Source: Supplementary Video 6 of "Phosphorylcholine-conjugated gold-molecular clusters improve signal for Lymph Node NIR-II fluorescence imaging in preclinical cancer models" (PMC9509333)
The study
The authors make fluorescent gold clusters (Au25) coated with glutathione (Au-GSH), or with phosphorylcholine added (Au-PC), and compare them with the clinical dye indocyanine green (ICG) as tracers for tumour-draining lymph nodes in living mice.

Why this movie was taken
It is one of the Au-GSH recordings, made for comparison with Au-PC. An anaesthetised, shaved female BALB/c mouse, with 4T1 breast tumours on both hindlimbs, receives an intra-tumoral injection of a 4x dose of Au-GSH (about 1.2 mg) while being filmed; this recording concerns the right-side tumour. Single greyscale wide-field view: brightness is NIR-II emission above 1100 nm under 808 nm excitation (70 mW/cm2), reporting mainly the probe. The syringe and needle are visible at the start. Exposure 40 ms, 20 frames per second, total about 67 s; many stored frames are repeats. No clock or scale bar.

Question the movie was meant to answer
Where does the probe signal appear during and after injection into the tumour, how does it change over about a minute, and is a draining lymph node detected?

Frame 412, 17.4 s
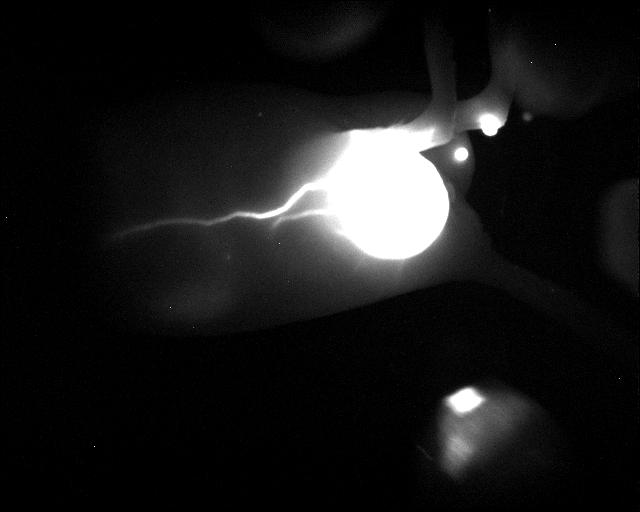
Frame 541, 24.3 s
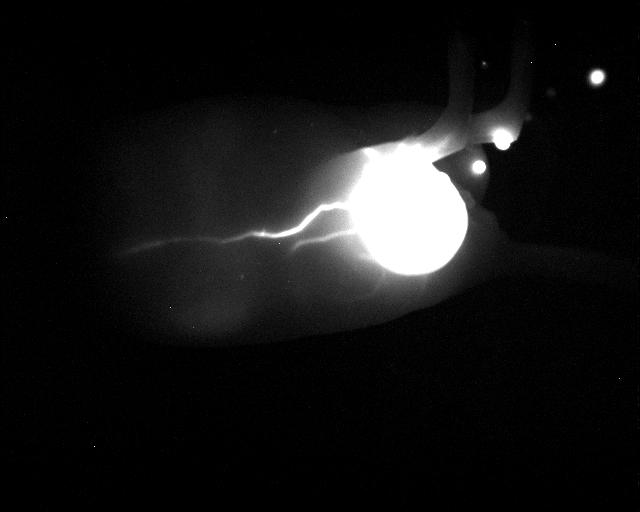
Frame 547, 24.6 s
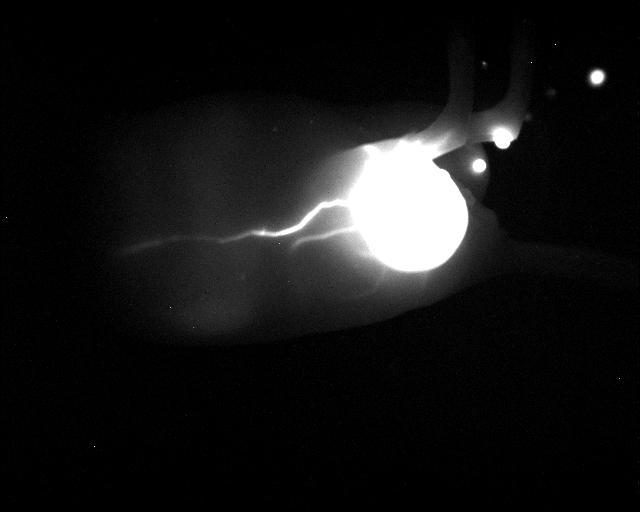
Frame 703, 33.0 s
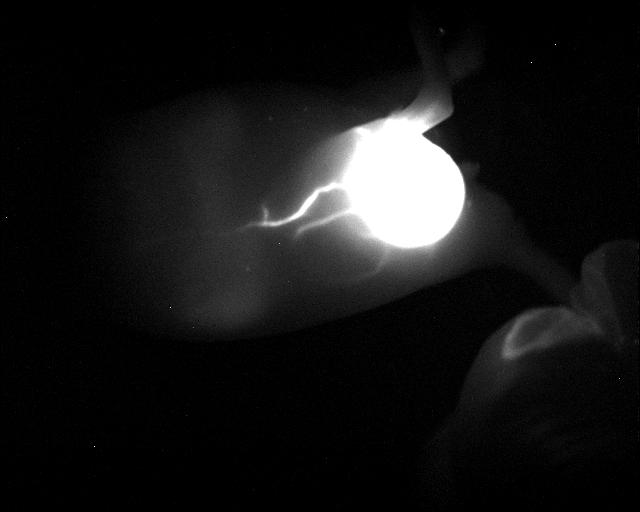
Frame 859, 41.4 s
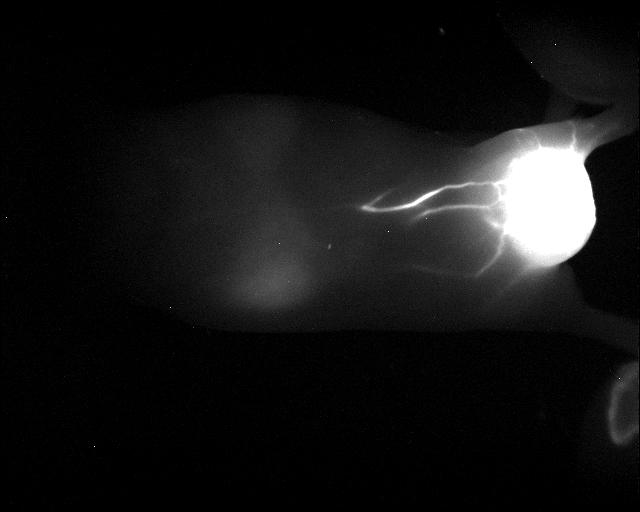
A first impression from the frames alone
The main channel empties beyond a branch point just as the side branch there fills. Seen: the long flank channel, filled to the edge of the lit field by about 11 s, dims first in its midsection (about 22-24 s) and then at its far end (25-33 s). The stretch next to the tumour stays bright. A short side branch appears at the bright/dark boundary by about 26 s, before the wipe arrives, and the segment beyond never refills. Inference: when injection pressure fell, control of flow may have switched at this junction. Unlabelled fluid from a tributary may wash out the far segment while labelled fluid backs into that tributary, or flow may be diverted into the branch. This would be a visible change from injection-driven to resting flow within about 15 s. A simple fall in supply does not readily explain a boundary fixed at a branch, nor the branch filling late.

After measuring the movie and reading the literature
Dye-filled flank vessel clears beyond a side branch
In one mouse, about ten seconds after dye was injected into a tumour, the far part of a long vessel under the flank skin faded while the part leading up to a side branch stayed bright, and dye then entered that branch.

The tests that would decide the mechanism cannot be run here: flow direction is not resolved, no second tracer was given, and no tissue was stained. The claim rests on one event in one animal, with 0 of 5 other movies repeating it.

What is seen is solid. A long flank vessel fills from the tumour, then its far part fades while the stretch up to a side branch stays bright. With the animal still, the middle falls from about 21 to 5.5, against off-vessel controls below 2. Nearer the branch, only 45% is lost before wiping begins, so wiping may contribute to the remainder there.

The order differs slightly from the first reader's. The middle had lost 30% by frame 541 and nearly half by frame 562; the branch clearly fills from about frame 568. So branch filling does not start the clearing. At the junction the two do coincide: the trunk just beyond fades faster as the branch brightens. The channel had been steady with the needle already out, and clear fading followed handling of the limb. Handling is a possible trigger; simple needle withdrawal is a poor one.

A caution: the trunk next to the tumour is at or near the camera's limit, so its steadiness proves nothing about supply. The junction, on average below that limit, kept 96%. That still speaks against a plain fall in supply, less strongly. The simplest account is unlabelled fluid entering beyond the junction, with remaining tumour outflow taking the branch. This is inference.

Vessel type is close to open. A chest glow appears while the front is mid-flank, the front is fast, and no node sits on the trunk. But the nearby chest control brightened equally, and the kidney stands out from its surroundings only after the channel reached the field edge. The authors label a weak node nearby, and vein and lymphatic run together (PMC4045915). Video 4's node-fed channel creeps and stays filled by eye, but with another probe and tumour.

The paper's images of this condition start at 3 min, after the event, and the passages read do not mention it. The nearest paper opened, PMC3565997, shows injection-driven dye on this line, not clearing at a branch. What remains new is that single timed sequence; dye being pushed into a vessel and washed out is an ordinary kind of event.

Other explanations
1. Lymphatic version (forced efferent flow, then unlabelled lymph or a valve acting at the junction): about 0.4 for the vessel type. Flank lymphatic valves are documented (PMC4785392). Not excluded.

2. Handling as trigger (limb pulled, frames 412-475; clear fading follows): about 0.4, compatible with the above. The channel was steady over frames 301-412 with the needle already out, which speaks against needle withdrawal as the immediate trigger. One event cannot establish cause.

3. Fall in supply with passive run-off: about 0.2, raised because the proximal trunk is clipped and could have dimmed unseen. Against: the unclipped junction keeps 0.96, and the branch brightens while the trunk beyond fades.

4. Constriction, valve closure or clot just beyond the junction: about 0.15. Explains the late cut-off, not the earlier clearing farther out.

5. Posture, focus, bleaching or wiping: <0.05 for the fade in frames 505-613. Wiping may contribute to the later loss.

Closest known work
Nearest: PMC3565997 (opened): dye injected into the subiliac node runs to the axillary node at 0.26-2.09 mm/s, in a lymphatic about 200 um from an unstained superficial epigastric vein. Same: injection-driven dye on this flank line. Left as new: clearing beyond a junction with delayed branch filling, in one animal.

PMC4045915 (opened): tumour-enlarged superficial epigastric artery, vein and lymphatic run together; dye reaches blood within minutes. No seconds-scale washout in the passages read.

PMC4785392 (opened): flank lymphatic perfused through the inguinal node; valves and contraction. No branch switching in the passages read.

PMC5897414 (opened): inguinal-to-axillary lymphatic one-way, without branching networks; footpad injection, minutes scale.

PMC3744037 (opened): transiently raised lymphatic function after injection, 2-5 min; rat tail.

PMC6961945 (search result only): lymphatic detours after ligation, over days.

PMC9509333 (source, opened).

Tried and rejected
Phase correlation failed for frames 472-499, so template matching on the bright bend was used. Far-end values before frame 505 depend on pose and the edge of illumination and were not compared. Proximal-trunk steadiness was rejected as evidence because of clipping. No speed in mm/s: the movie has no scale. Ten literature searches found no report of this event; titles and abstracts only, so absence is weak evidence.

